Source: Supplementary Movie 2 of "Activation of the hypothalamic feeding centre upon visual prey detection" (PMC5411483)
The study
The authors image neuronal activity in previously unfed zebrafish larvae, free-swimming or held in agarose, to study how visual information about prey relates to the inferior lobe of the hypothalamus (ILH), a proposed feeding centre.

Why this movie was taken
A larva (5 d.p.f. in the matching figure) is embedded in agarose with the agarose around the head removed, and a single paramecium swims in the chamber. Genotype UAShspzGCaMP6s; hspGFFDMC76A: the calcium sensor GCaMP6s (brighter when calcium rises) is expressed in the ILH; this Gal4 line also labels the preoptic area and skin. Epi-fluorescence, greyscale, acquired at 33.33 frames per second. Left: whole view; the dashed yellow circle presumably marks the paramecium. Bottom right: enlarged head. Top right: traces labelled Right (magenta) and Left (green), presumably fluorescence of the right and left ILH; axes are unnumbered. No clock or scale bar is visible; the playback speed and the real time covered are not stated.

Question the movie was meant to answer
Does the calcium signal in the ILH change while a paramecium swims near a restrained larva, and if so, is this related to the position or movement direction of the paramecium?

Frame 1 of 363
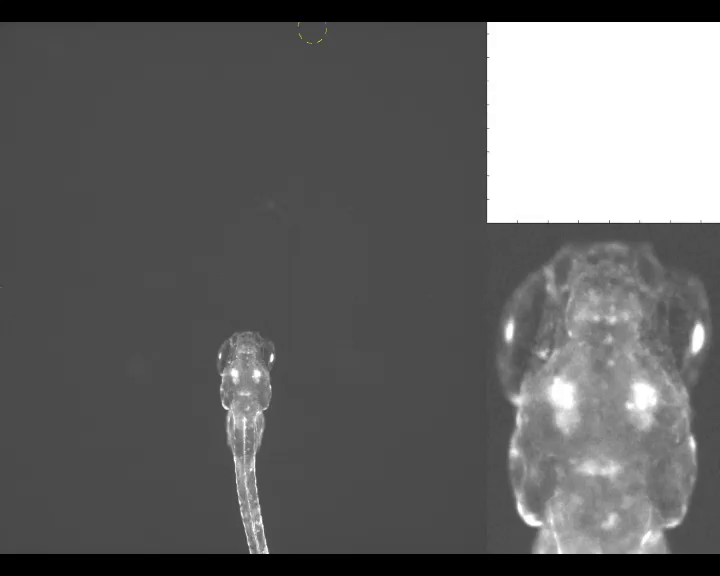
The larva is an inexperienced hunter: it has never fed, yet larvae at this age can already recognise small moving objects as prey. In zebrafish generally, the retina sends prey-like motion to the optic tectum and pretectum. Other work links pretectal prey-responsive neurons to the inferior lobe of the hypothalamus (ILH), paired lobes beneath the midbrain that may turn sight of food into motivation to feed. Here ILH neurons carry GCaMP6s, which brightens when firing lets calcium in. It rises and decays slowly, so a brief burst should leave a glow outlasting the stimulus. Agarose holds the body while leaving the head clear, so the paramecium alone decides where it appears in the visual field, and any ILH response can be compared with its position and heading.

At the start, the paramecium, if the dashed circle marks it, lies far ahead of the snout at the edge of the view. Two bright patches flanking the midline behind the eyes are presumably the left and right ILH, both already bright. That could be strong expression, resting calcium or ongoing activity; one frame cannot separate these, and the traces are still empty. Labelled skin outlines the head and trunk, and epi-fluorescence adds its light to the deeper neuronal signal.

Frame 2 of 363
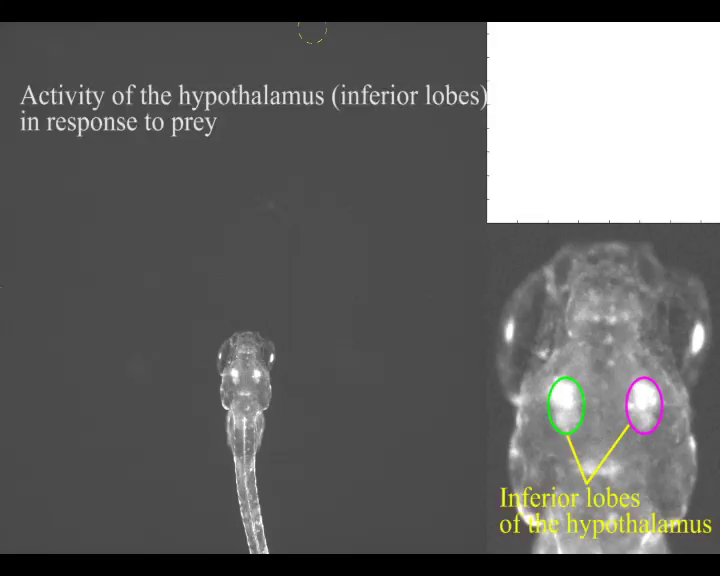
The larva's brain shows no visible change over this interval, and the marked paramecium stays far ahead of the snout, so this still serves as a view with distant prey. The authors' labels now confirm that the two bright patches are the inferior lobes. If the outlines match the trace labels, each lobe will be read separately, left and right. That matters because in zebrafish the optic nerves cross completely, so prey seen by one eye first reaches the opposite side of the brain. Unequal lobe signals could therefore reflect which eye sees the prey, while matched signals would suggest input shared across the midline or a common state such as arousal.

Each outline pools many neurons, and the front of each lobe is brighter than the back, perhaps from denser labelled cells or stronger expression. The title's "response to prey" is not yet shown, since the traces remain empty.

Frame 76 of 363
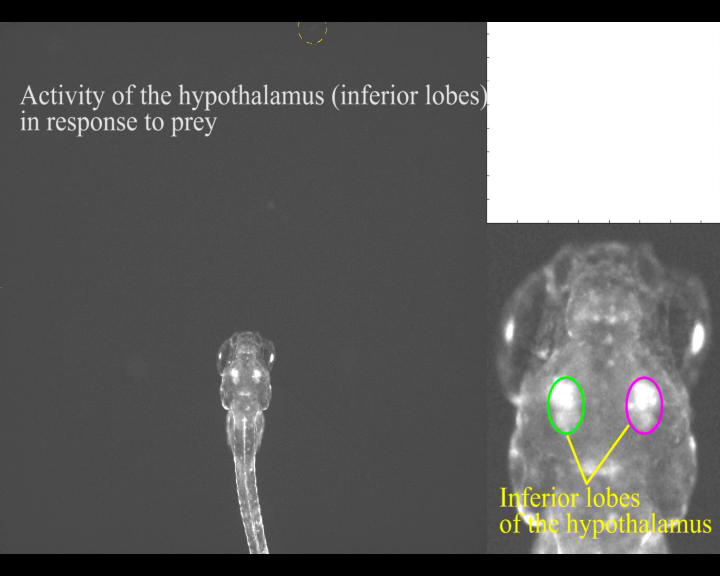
The larva and its inferior lobes show nothing new here, because this stretch is a single held image: even the fine camera noise stays fixed, whereas a live recording would flicker from frame to frame. That also explains why the prey marker has not moved. Paramecia typically swim on the order of a millimetre per second, so a swimming cell should have shifted visibly had real time passed in this view.

The steady GCaMP6s signal therefore cannot be taken as evidence that ILH neurons stay quiet when prey is distant. It gives a starting picture only, in which both lobes glow most strongly at the front. A true baseline needs moving frames in which the lobes can be followed as the prey's position changes.

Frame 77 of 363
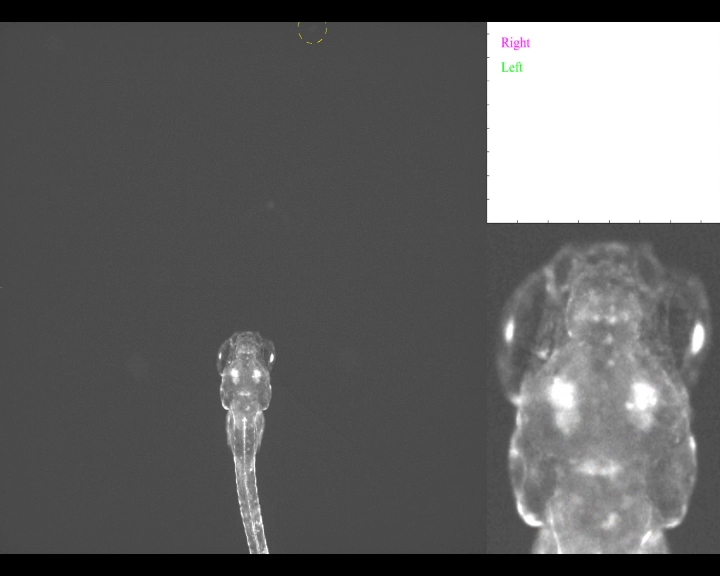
The larva's inferior lobes cannot yet be judged for a response, because the same held image continues under new annotation: the glow is unchanged, and the marked prey is still nearly four head lengths ahead of the snout. The outlines have gone and the trace labels have appeared, so the recording is probably about to run.

The labels match the earlier outlines, so each lobe can be assigned to the larva's own left or right, as expected if it is viewed from above. The marked prey lies slightly right of the body axis. Given the crossed optic nerves, a right-eye view would reach the left tectum and pretectum first, so a lobe response that kept this sidedness might start or be stronger on the left. That is a prediction, not something seen here.

Without the outlines, each lobe shows a bright front cluster and a dimmer rear part, which could make the pooled signal depend mostly on the front cells.

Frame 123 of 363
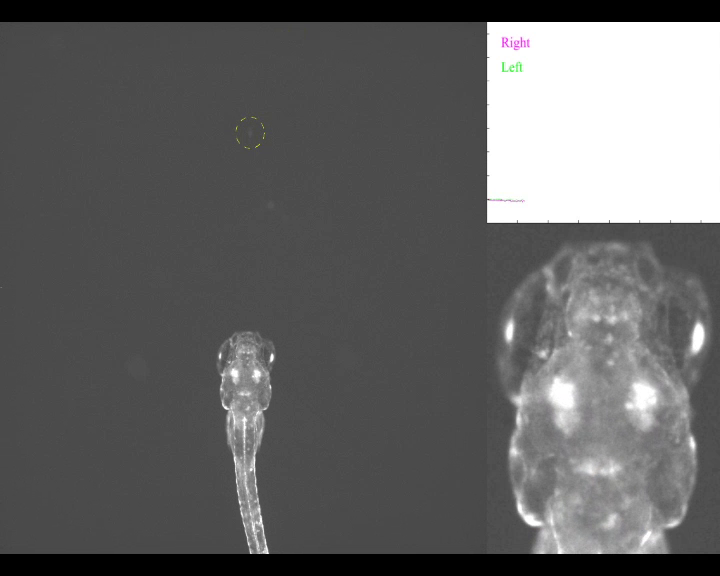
The inferior lobes stay at rest while the prey swims toward the larva, giving the first usable baseline. The paramecium covers over a third of the distance, from about four head lengths ahead of the snout to about two and a half, and drifts from slightly right almost onto the midline. Left and right GCaMP6s traces run flat and overlap, and neither lobe brightens. The traces starting as the prey begins to move supports the earlier guess that the opening was a held image.

A distant paramecium moving ahead of the snout is therefore not enough to drive a detectable pooled ILH response here. Its image is probably still small and, on this nearly head-on course, sweeps only about a dozen degrees around the snout, giving motion-sensitive retinal and pretectal neurons a weak stimulus. A few active cells could be hidden in the pooled signal. The eyes have not turned inward, as they do in zebrafish when hunting begins, so the larva shows no sign of having engaged this prey.

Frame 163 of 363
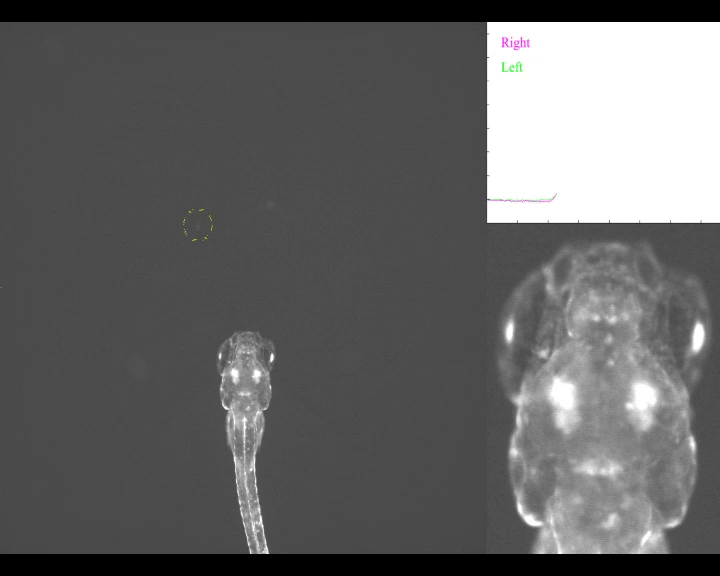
The inferior lobes begin to respond: after staying flat while the paramecium crosses the midline and turns leftward, both traces bend upward at the very end. By then the prey is about one and a half head lengths from the snout and roughly 25 degrees to the larva's left. The rear part of each lobe looks slightly brighter while head and body stay still, so firing that lets calcium into ILH neurons is more likely than movement.

The prey has become closer and is now sweeping sideways across the visual field, which probably drives prey-sensitive retinal and pretectal cells better than its earlier head-on course. Distance and direction changed together, so this event cannot separate them, and GCaMP6s lag means the trigger probably came slightly earlier. A spontaneous burst is also possible.

Prey on the left should favour the right lobe if crossed input kept its sidedness, but the traces lift too closely together to name a leader. The eyes have not converged, so the response starts without visible hunting.

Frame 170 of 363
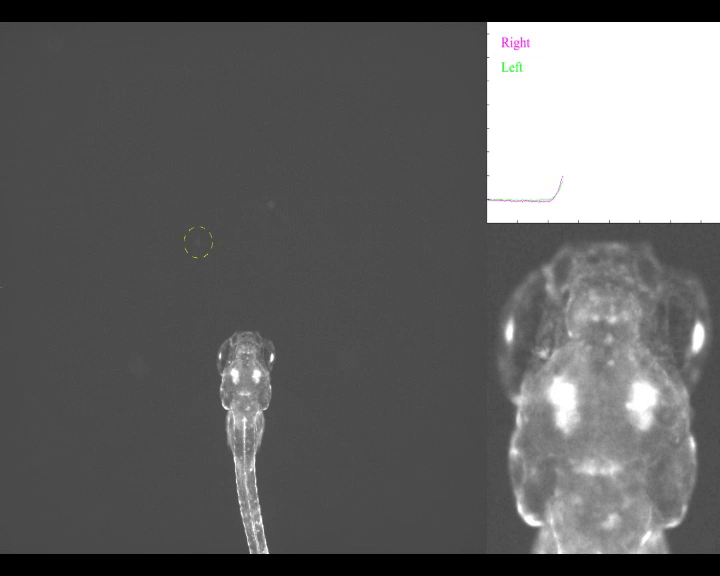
The inferior lobes are now in a strong, shared response: both traces climb together to about three times the rise above baseline seen at their first bend, with no plateau yet. Calcium is therefore still entering faster than it is cleared, although GCaMP6s binds calcium slowly enough to stretch a short burst into a ramp. The rear part of each lobe brightens most clearly, while skin and eye signals stay steady, which argues against a change in lighting or focus. Rear neurons thus contribute to the response, so the earlier idea that front cells dominate is weakened, though the front is too close to white to judge.

The paramecium has stopped drifting sideways and now approaches nearly parallel to the body, still left of the snout, changing angle by only a few degrees. Either nearness or the lag after the earlier sweep could explain the continuing rise. The lobes start together, and only at the end of this step does the right trace begin to pull ahead. A common onset despite left-sided prey suggests input shared across the midline or a common arousal state, and in other larvae of this driver line the two lobes also respond to paramecia in a correlated way [PMC6799978]. The eyes remain unconverged.

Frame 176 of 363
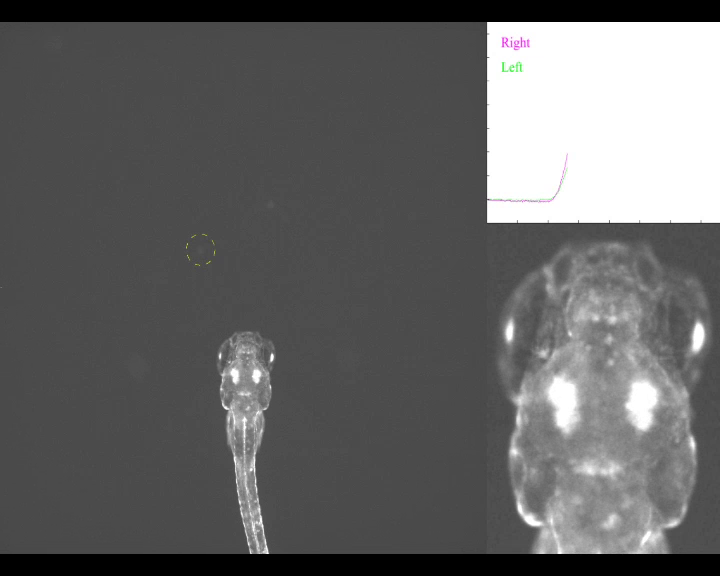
The inferior lobes are still ramping up together at a steep, steady pace, each trace reaching nearly twice its previous height above baseline with no plateau. Calcium is probably still entering faster than neurons clear it, though sensor lag means firing may already be past its peak. The rear of each lobe fills in toward white, more strongly on the right, so more cells, or stronger firing by the same cells, contribute there.

The right trace now stands about one and a half times as high as the left, while the prey lies about 30 degrees to the left. That fits crossed visual input favouring the opposite lobe. The two traces grow by the same factor in this step, however, so a fixed difference in labelling could give the same gap.

The paramecium advances only slightly and barely changes bearing, so continued sideways sweep is not needed to sustain the climb. The eyes remain unconverged.

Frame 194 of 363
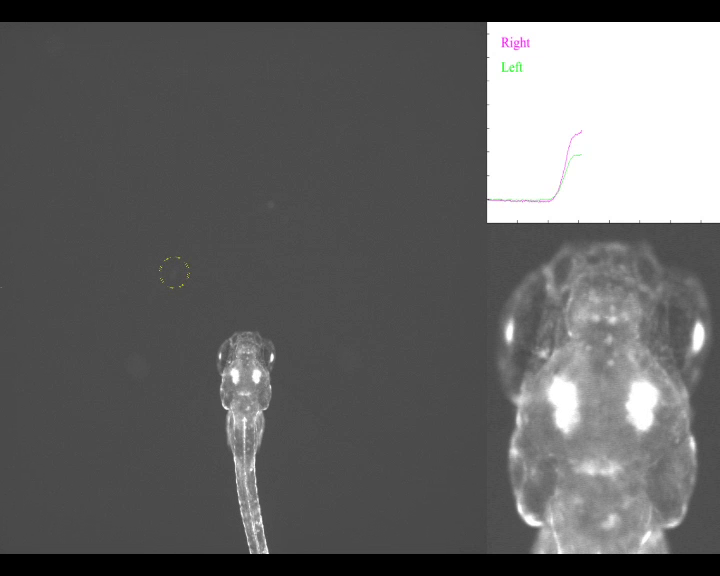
The inferior lobes go from a steep ramp to a near-plateau, and the right lobe stays ahead. Both traces keep climbing, then bend over; the left flattens while the right still creeps up, to roughly 1.6 times the left's rise. Calcium entry and clearance are now probably close to balance, with firing past its fastest phase, although detector saturation could flatten the traces too.

The prey first nearly stalls, then veers left and backward, moving from about 30 to 50 degrees off the snout at almost constant distance. The lobes therefore climbed while the prey barely moved and levelled off as it swept sideways, so sensor lag or sustained drive from nearby prey explains the climb better than ongoing sweep.

The gap between the lobes widens in height but hardly in proportion. A steady advantage of this kind fits crossed input from the left eye, yet it is also what one would see if the right lobe simply reported the same activity with a larger signal. The eyes still do not converge, so this strong activity comes without visible hunting.

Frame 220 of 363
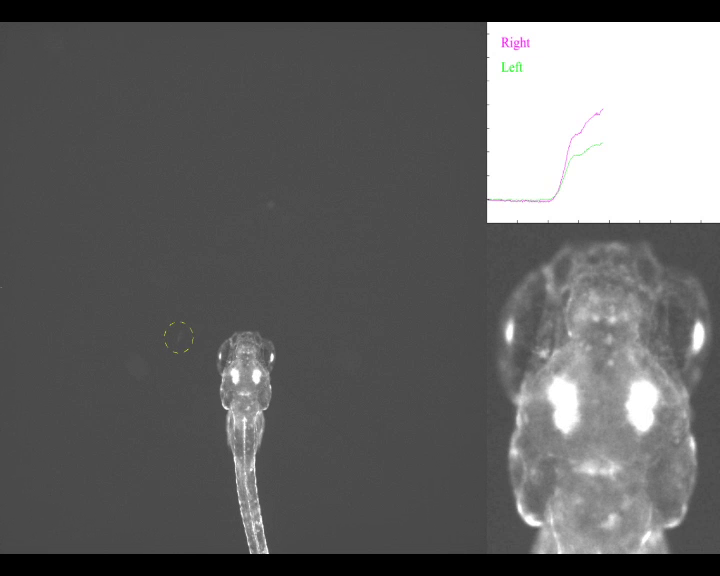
The inferior lobes start a second, slower climb after their brief near-plateau, as the prey swims back alongside the head. The right trace gains about a third on its earlier rise and the left about a quarter, so the right now stands about 1.6 times the left's height above baseline. The plateau was therefore a pause, and neither a final calcium balance nor full saturation of the pooled signal explains it.

The paramecium moves from about 50 degrees left of the snout to level with it, under one head length away. That closer, 45-degree sweep probably renews drive from motion-sensitive visual cells, although sensor lag could make this the delayed effect of the earlier sideways veer.

Prey this far to the side is almost certainly seen by the left eye alone. The stronger right lobe fits crossed input, while the left lobe's continued rise suggests that some of the signal also crosses the midline or reflects shared arousal. The eyes remain unconverged.

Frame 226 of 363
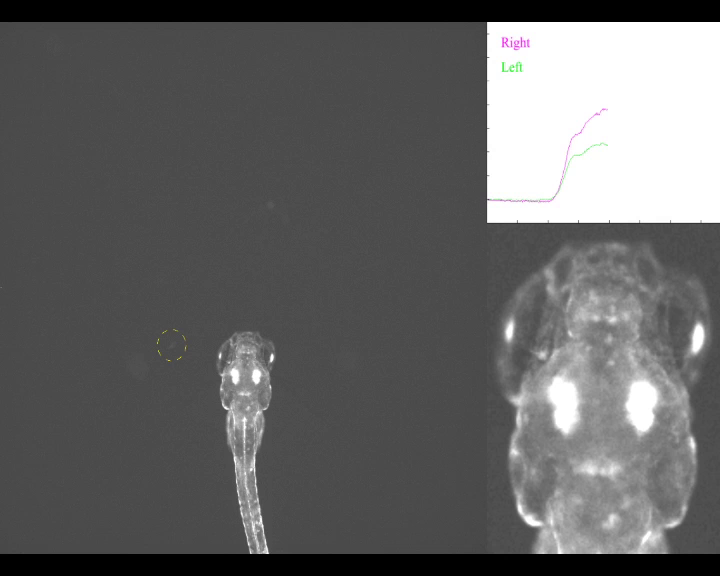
The inferior lobes stop climbing: the right lobe holds at its highest level so far, while the left has just begun to slip, by about a twentieth, leaving the right about 1.7 times as high. Calcium entry and clearance have probably come close to balance, which means many neurons are still firing or calcium is lingering on the slow sensor. The interval is too short to tell these apart, or to tell a true peak from another pause.

At this moment both eyes flick together by roughly two to three degrees while the snout stays still. They turn toward the larva's right, away from the prey, and end a much slower leftward drift of both eyes that began before the lobes responded. The left eye swings slightly inward but the right swings outward, so this is a small paired gaze shift. It is not the rapid turning-in of both eyes that marks the start of hunting in zebrafish larvae [PMC6783268]. It may be a routine eye movement, and its timing near the peak may be chance.

The paramecium slides from just behind level with the snout slightly further back, opening the distance by about a tenth of a head length and changing bearing by only a few degrees. Weaker visual drive could contribute to the levelling, but sensor lag makes an immediate link to this retreat or to the eye flick doubtful. The larva still shows no visible pursuit.

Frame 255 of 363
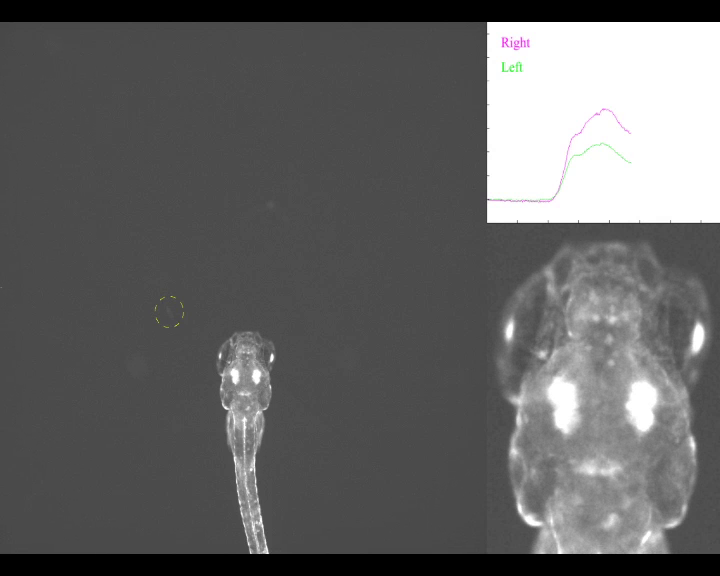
The inferior lobes pass their peak and begin to switch off together, so the second plateau was the top of the response. The right trace loses over a quarter of its height above baseline and the left about a third, and both lobes thin slightly at their rear edges. Calcium is now cleared faster than it enters. Because GCaMP6s decays slowly, firing has probably dropped sharply, though some may continue.

The decline begins while the paramecium barely moves beside the head, still within about one head length. It continues as the prey starts swimming forward, from slightly behind the snout to slightly ahead on the left. Nearness alone therefore does not sustain the response. The drive probably weakened as the prey's sweep slowed, but adaptation, or its position well to the side, could also explain this.

The right lobe remains higher, now nearly 1.8 times the left. Renewed movement has not yet reversed the fall, perhaps because of sensor lag, and the eyes remain unconverged.

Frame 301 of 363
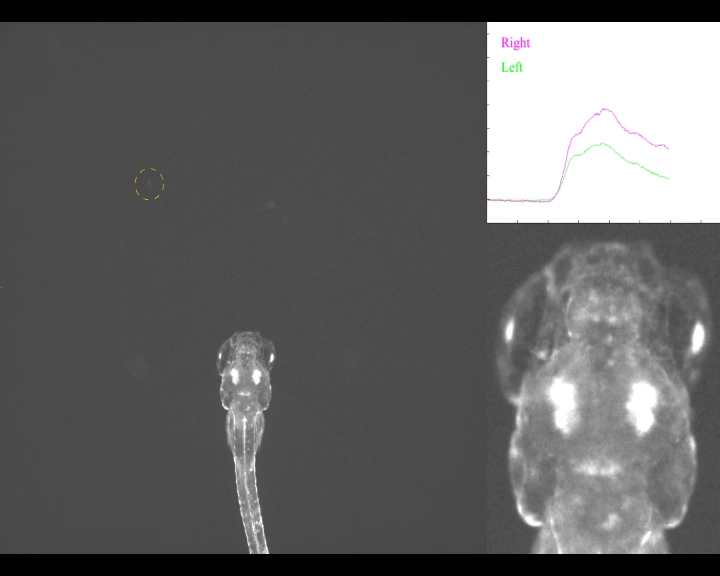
The inferior lobes keep switching off, but unevenly: the right loses about a quarter of its remaining height above baseline and the left over two fifths, leaving the right roughly 2.5 times higher. A fixed difference in labelling should scale both traces alike, so this widening gap suggests longer-lasting drive to the lobe opposite the prey, although saturation or unequal calcium clearance could contribute. The rear cells show it directly, since those on the right barely dim while those on the left fade.

The fall pauses in both lobes as the paramecium starts sweeping forward, then resumes; later only the right levels off, while the left keeps sinking. These shoulders suggest brief bursts of firing during slow GCaMP6s decay, the later one mainly on the right.

The prey swings from about 75 to 40 degrees left, then recedes at nearly constant bearing to over two head lengths away. This sweep restores no real climb, which weakens the earlier idea that sideways motion alone drives the lobes. It also runs from tail toward nose, opposite to the sweep that preceded the rise, so a preference for one direction remains possible. Increasing distance, retreat or adaptation could equally explain the weak effect. The eyes remain unconverged.

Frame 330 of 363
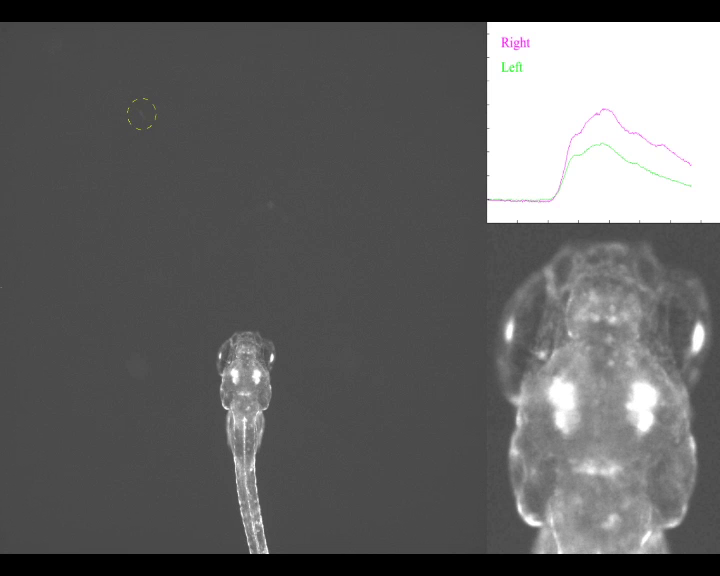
The inferior lobes are now winding down together, as the right lobe's brief hold ends and its trace drops again. The right loses about three tenths of its remaining height above baseline and the left nearly two fifths, so the right now stands about 2.8 times the left. Smooth falls of this kind are what calcium clearance and slow GCaMP6s decay would give with little new firing. The left still fades somewhat faster, though, so slower clearance on the right, or a little continued firing there, cannot be dismissed; these may add to the short right-sided burst suspected earlier. The rear of both lobes dims, proportionally more in the left, while front cells stay too close to white to judge.

The paramecium swims steadily away, from over two to about three head lengths, and drifts from about 35 to 27 degrees left. Prey nearer than this drew no response on its approach, so the remaining glow probably reflects past activity, though persistent low firing is possible. The eyes remain unconverged.

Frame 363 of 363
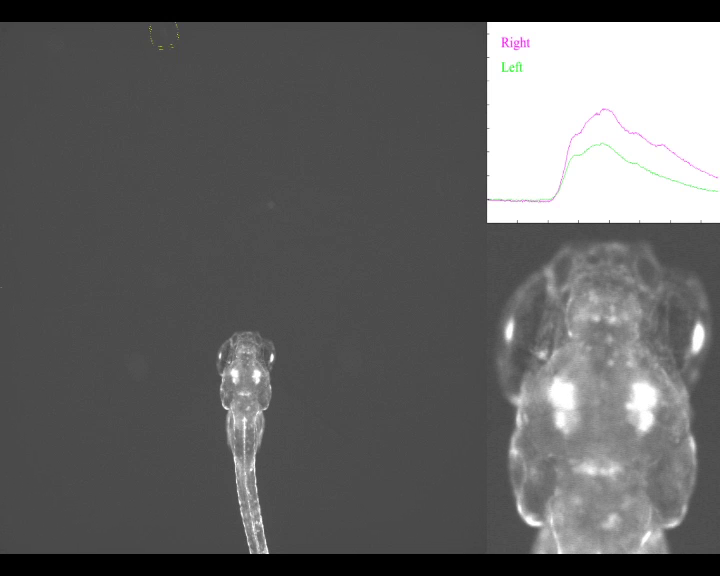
The inferior lobes keep returning toward rest without new bursts. Both traces fall smoothly and flatten, each losing about a third of its remaining height above baseline, and the right stands roughly three times the left. The rear cells dim slightly further. This supports passive calcium clearance plus slow GCaMP6s decay, though weak residual firing is possible. Neither lobe is fully at baseline: the right retains about a quarter of its peak rise, the left about a seventh.

The paramecium swims away to nearly four head lengths, from about 27 to 15 degrees left, and reaches the edge of the view. Prey this far off drew no response at the start, so the lobes now report a past encounter.

Overall, ILH activity rose around a close pass and gave a larger, longer signal opposite the prey, fitting crossed visual input. One pass cannot separate distance from direction, or exclude water movement or smell sensed by the exposed head, unequal labelling, or spontaneous activity. The eyes made only a small paired flick near the peak and never visibly converged, so the lobes were activated without overt hunting.

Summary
Zebrafish retinas send prey-like motion to the tectum and pretectum. Other work links pretectal neurons to the inferior lobes of the hypothalamus (ILH), which may turn sight of prey into feeding drive. Only frame numbers are available as times. The opening, to frame 77, is a held image. Both lobes then stayed at baseline while the paramecium approached from afar (frame 123). At about frames 157–160, with prey about one and a half head lengths away and just over 20 degrees to the larva's left, calcium rose in both lobes together. It climbed steeply through frame 176, paused near 194, and peaked around 220–222 with prey beside the head. The right lobe, opposite the prey, rose about 1.6 times as high as the left. Both eyes made a small paired flick at frames 222–227, without converging. By frame 255 both lobes were declining although prey was still near. They decayed, with small shoulders, as it left, and remained above baseline at frame 363. GCaMP6s lag probably stretched both the rise and fall.

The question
The movie answers partly. ILH calcium clearly changes while a paramecium swims near: flat at frame 123, rising at 163–176, highest around 220–222, falling from 255 to 363. A relation to position is supported, since distant prey ahead drew no detectable response and the right lobe was stronger with prey on the left. A role for movement direction is not resolved. The rise began after prey crossed the midline and moved nose to tail, the condition in which other larvae most often start hunting moving spots [PMC6783268]. A later tail-to-nose sweep (255–301) restored no real climb. But the climb also continued while prey barely changed bearing (170–176). Distance, bearing and heading changed together in one pass, and chance activity, smell or felt water movement remains possible.

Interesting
First, the lobes start together, hold a steady ratio of about 1.5–1.6 through the climb, and diverge during decay to nearly threefold at the end, with a late shoulder mainly on the right. The steady ratio could be unequal labelling, but the later divergence could not. Shared recruitment followed by longer drive opposite the prey would fit, and in other larvae of this driver line the two lobes respond to paramecia in a correlated way [PMC6799978]. Confidence is moderate, since saturation or slower clearance on the right could distort the ratio. Mirror-image passes, one-eye stimulation and unilateral pretectal ablation would test it.

Second, activity falls while prey is still within about one head length, and renewed motion does not restore it. Adaptation or waning interest is possible, as is an unfavourable bearing or direction. The fall follows the small eye flick away from the prey, which may be coincidence. Confidence is low. Projected dots repeated at fixed distance, size and speed, in both directions and with eye tracking, would separate these.

Third, the lobes respond strongly without visible eye convergence, so ILH activation may reflect prey detection or motivation rather than the hunting command. Paralysed larvae of the same driver line also raise this activity when given paramecia [PMC6799978]. Others argue that the inferior lobe serves sensory integration more than feeding motivation [PMC6407210]. Confidence is moderate for this pass, although restraint could suppress hunting. Tracking eyes and tail during ILH imaging, then silencing ILH neurons in free-swimming larvae, would test it.

